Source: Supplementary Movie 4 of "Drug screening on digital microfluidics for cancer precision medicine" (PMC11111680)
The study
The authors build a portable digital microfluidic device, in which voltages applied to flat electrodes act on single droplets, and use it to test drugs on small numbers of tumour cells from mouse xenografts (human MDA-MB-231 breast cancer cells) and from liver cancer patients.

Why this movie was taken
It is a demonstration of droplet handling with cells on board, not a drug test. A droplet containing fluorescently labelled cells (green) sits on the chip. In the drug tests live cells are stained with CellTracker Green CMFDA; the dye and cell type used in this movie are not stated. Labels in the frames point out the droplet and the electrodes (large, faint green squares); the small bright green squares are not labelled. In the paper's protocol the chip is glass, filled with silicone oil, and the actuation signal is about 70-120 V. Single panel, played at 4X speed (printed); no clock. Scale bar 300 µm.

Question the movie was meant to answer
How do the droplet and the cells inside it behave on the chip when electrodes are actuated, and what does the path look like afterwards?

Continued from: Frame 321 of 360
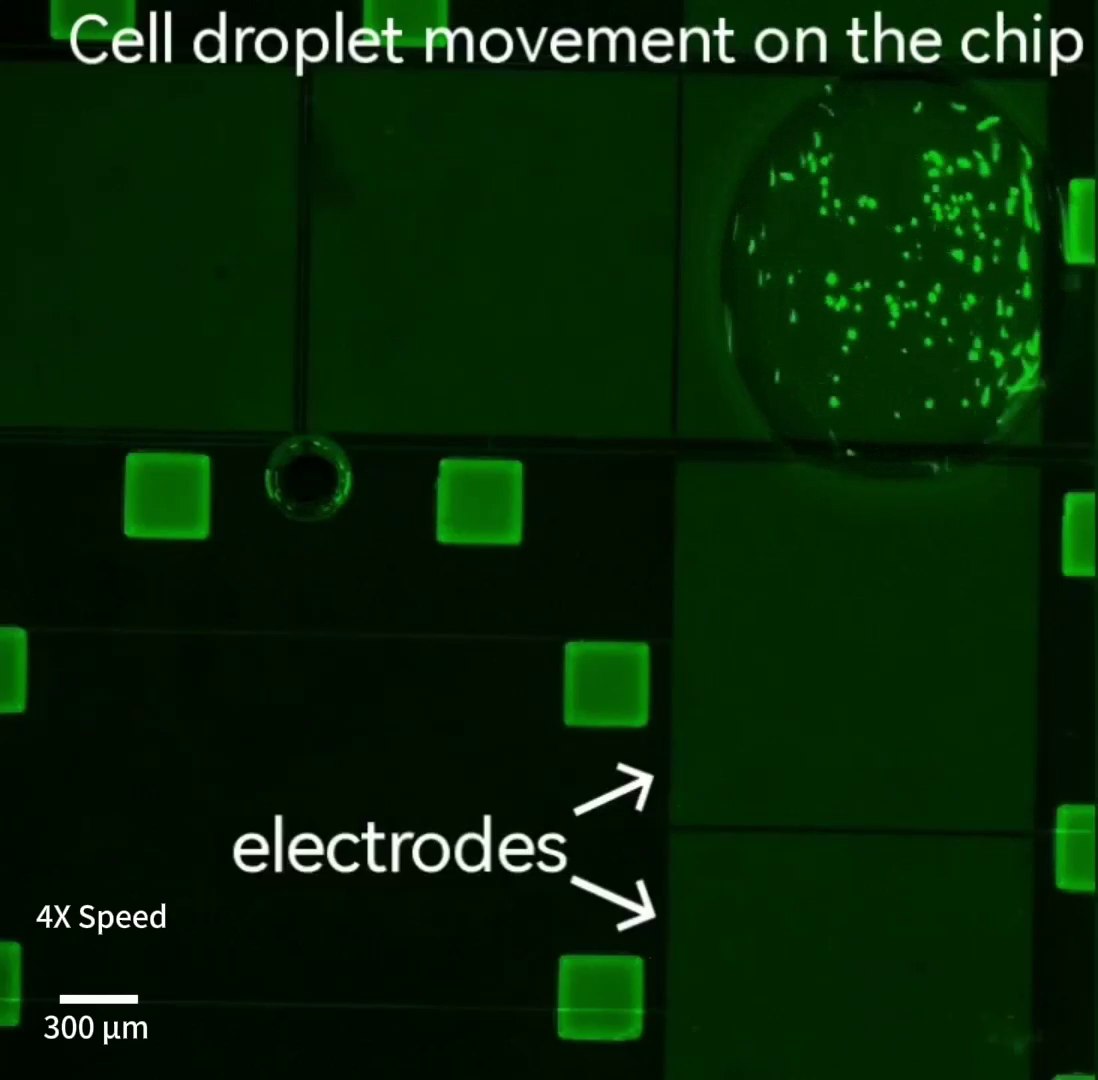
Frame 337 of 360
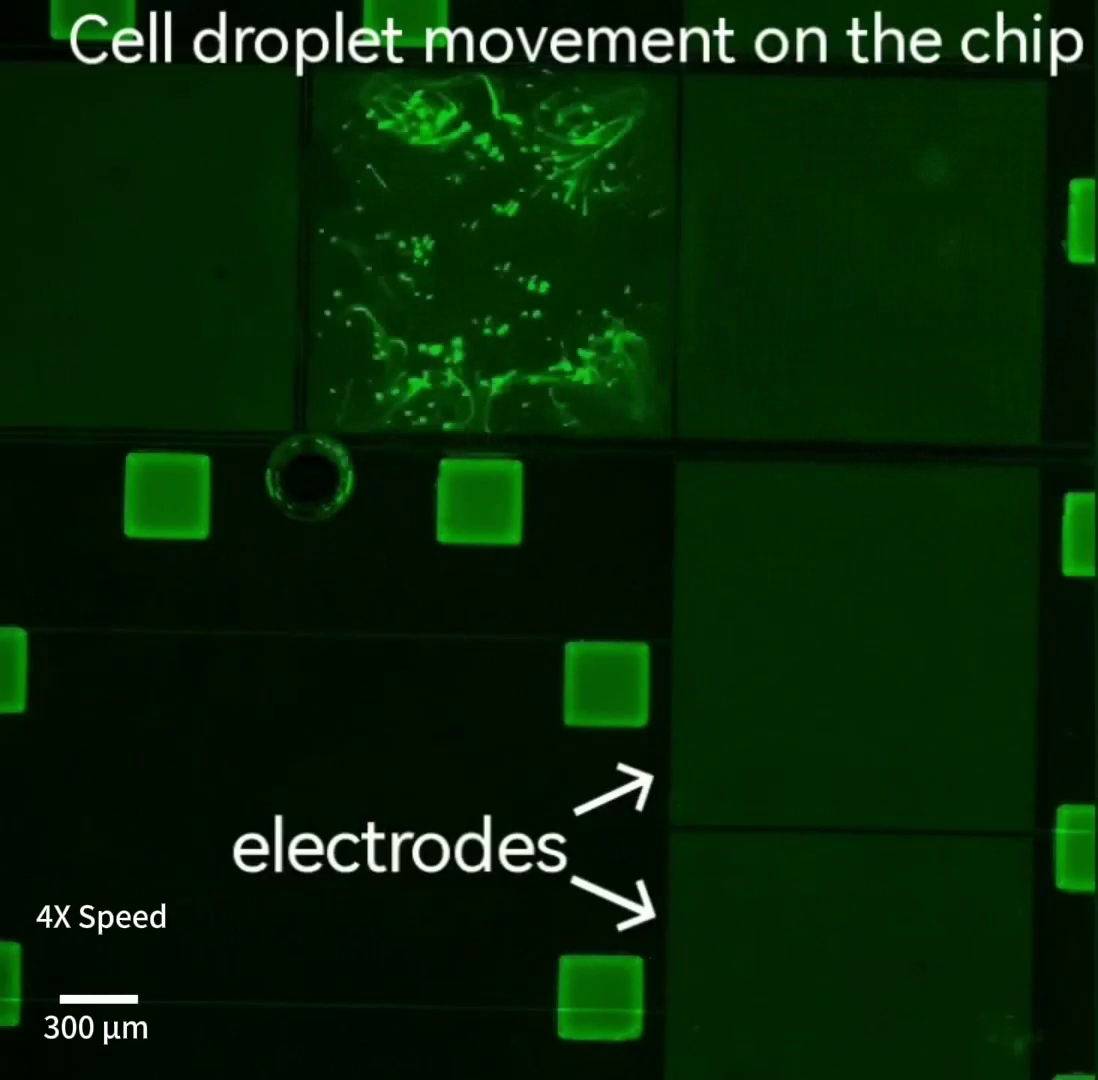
The droplet turns the corner again, carrying its cells along the row onto the middle electrode, probably because that electrode was actuated. Before leaving, it relaxes: some cells again lie beyond the outer edge of the corner electrode. This reversal favours a brief re-energising over the start of a step down the column. Old and new positions then share one picture, which hides the crossing.

On arrival the liquid fills the square electrode to its corners, so the voltage is probably still on; in other electrowetting chips a droplet held on an active electrode takes up nearly that electrode's shape (PMC6189997). Cells there draw curved and looped trails, some spanning about 400 µm, clearest as ovals in two corners, while central groups appear mostly as spots or short clusters. Different loops appear in two successive pictures, the second with no trace of the old position, so the circulation outlasts the crossing. That makes leftover motion from arrival a weaker explanation than the voltage itself. Alternating fields are used elsewhere to stir droplets, by shaking them or heating them unevenly (PMC11196738); which applies here, and the sense of rotation, cannot be read.

The vacated electrode holds no distinct cells, so the groups at the gap were not snagged. Besides the old haze it now carries a second, fainter patch about 320 µm nearer the column, with specks much dimmer than a cell. This patch was not there before the droplet's last, long stay, so a little material may have been left behind, though it need not be cells.

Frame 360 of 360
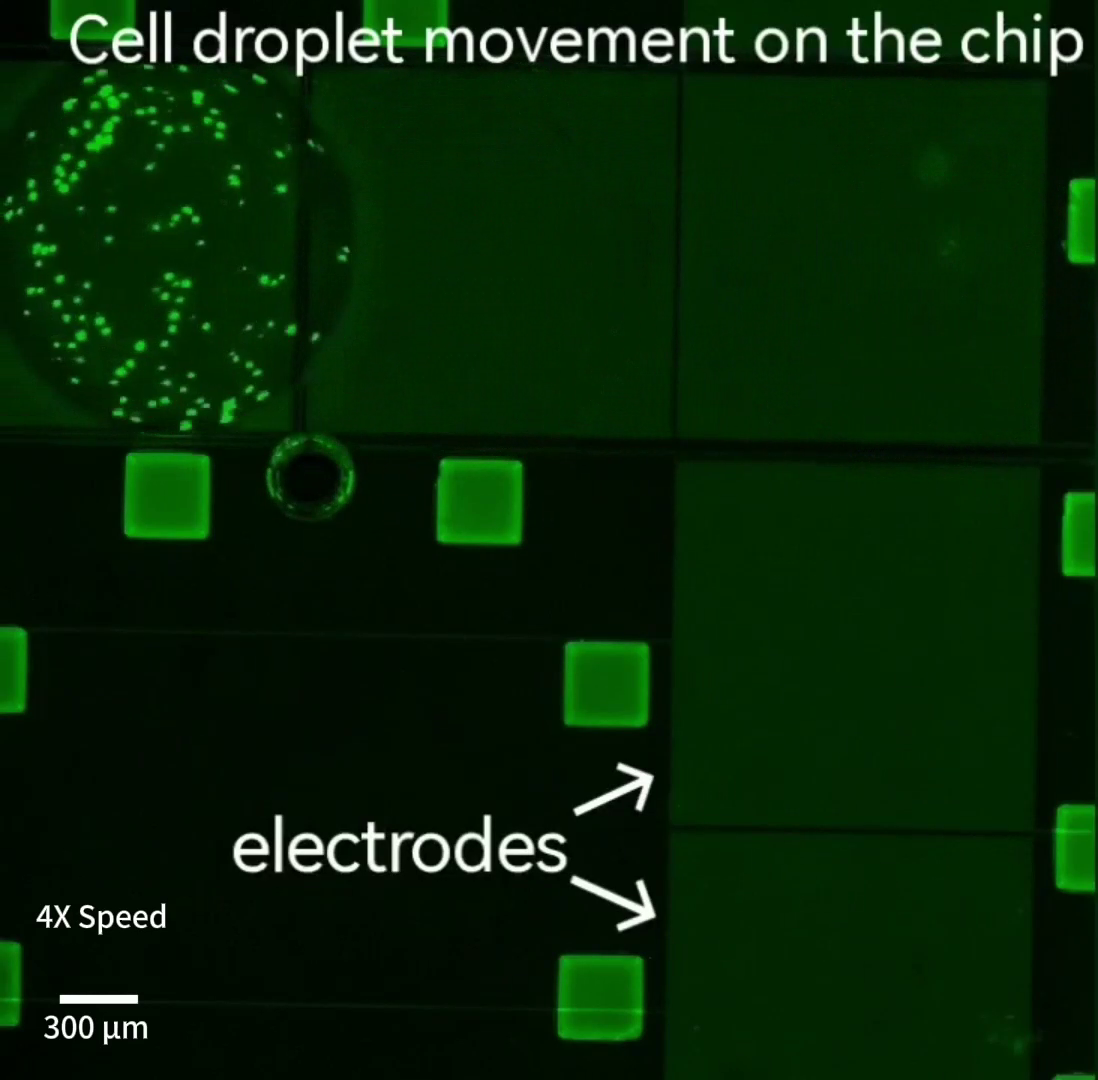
The droplet rounds up on the middle electrode, rests, then takes a last step along the row to the far electrode, probably as that one is actuated. The looped trails are first held unchanged. Once the rim rounds, the dense corner groups resolve into single cells and the loops are gone. This fits vortices that need the voltage, though motion left over from arrival would die away too.

Old and new positions again share one picture and hide the crossing. Afterward, interior cells are nearly spots while those along one flank streak up to about 170 µm along the rim, then shorten to spots: more evidence that recoil shears mainly the periphery.

The droplet ends with its trailing rim bulging about 190 µm over the gap, a few cells inside it. The electrodes behind hold no distinct cells, only the old haze, the newer faint patch on the corner electrode, which persists, and faint specks. The droplet still carries nearly as many distinct bright spots as at the start, about 130. Over the whole route, then, the cells travelled with the droplet without appreciable adhesion, although losing a few cannot be excluded and their viability was not tested here.

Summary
A water droplet about 1.4 mm across confines well over a hundred labelled cells, probably within oil, and carries them passively. Actuating an electrode pulls the wetting edge onto it, and interfacial tension then rounds the droplet. Actuation is inferred, and with no clock, times are frame numbers.

The cells rest on the corner electrode until about frame 31, when the droplet briefly spreads and recoils in place. They travel two electrodes down the column (by 48 and 59), return (by 72 and 106), and go two along the row (by 124 and 136). After a pause they go back to the corner (by 204 and 244), down the column (by 256 and 268), up again (by 286) and out along the row (by 337 and 360).

Each step stirs the suspension, often leaving dense flanks and a sparse centre. Later rim adjustments, and slow creep after a step, shift mainly peripheral cells. Each picture sums light over an interval and is held for about six frames, so moving cells draw trails, most crossings fall within one picture and speeds cannot be read. The return to the corner (frames 222 to 228) probably paused partly across.

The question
The movie answers this partly: clearly for transport, less so for cleanliness and not for cell health. The droplet moves both ways and turns corners without visibly splitting, and its cells go with it (frames 94, 181 and 360). Cells seen on two electrodes at once (frame 268) are positions from different moments, since one set vanishes later.

Vacated electrodes hold no distinct cells, suspected snags cleared, and the droplet ends with nearly as many bright spots as it began (about 130), so adhesion was not appreciable during these brief rests. The path is not perfectly blank, but the cluster on the lowest electrode was there before the first visit, and the main haze on the corner one probably was too. One faint patch on the corner electrode is new after the long stay there (frames 280 to 331). Losing a few dim or defocused cells cannot be excluded. Actuation timing, viability and drug response are not shown.

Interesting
First, curved and looped trails appear while the liquid fills an electrode's corners (frames 222 to 228 and 331 to 337) and are gone after it rounds up. Voltage-driven vortices may mix the cells and shear them. I am fairly sure of recirculation, but unsure of its cause. High-speed imaging of beads at several frequencies, with viability staining, would test both.

Second, the new patch on the corner electrode is much dimmer than a cell and persists to the end. It could be protein, cell debris, a defocused cell or matter from the oil, and might carry material between samples. I am fairly sure it is new, not of its identity. Image before loading, focus through both plates, stain for protein and DNA, and compare cell-free droplets and longer rests.

Third, two ringed bodies grow. The one beside the row widens from roughly 280 to 340 µm (frames 1 to 360), and one on the empty column electrode goes from barely visible at about frame 150 to about 70 µm by 240, before the droplet pushes it away. They are probably gas bubbles, which could hint at heating or degassing. I am fairly sure of the growth, not of its identity or cause. Measure temperature and repeat with degassed oil and with voltage or illumination off.

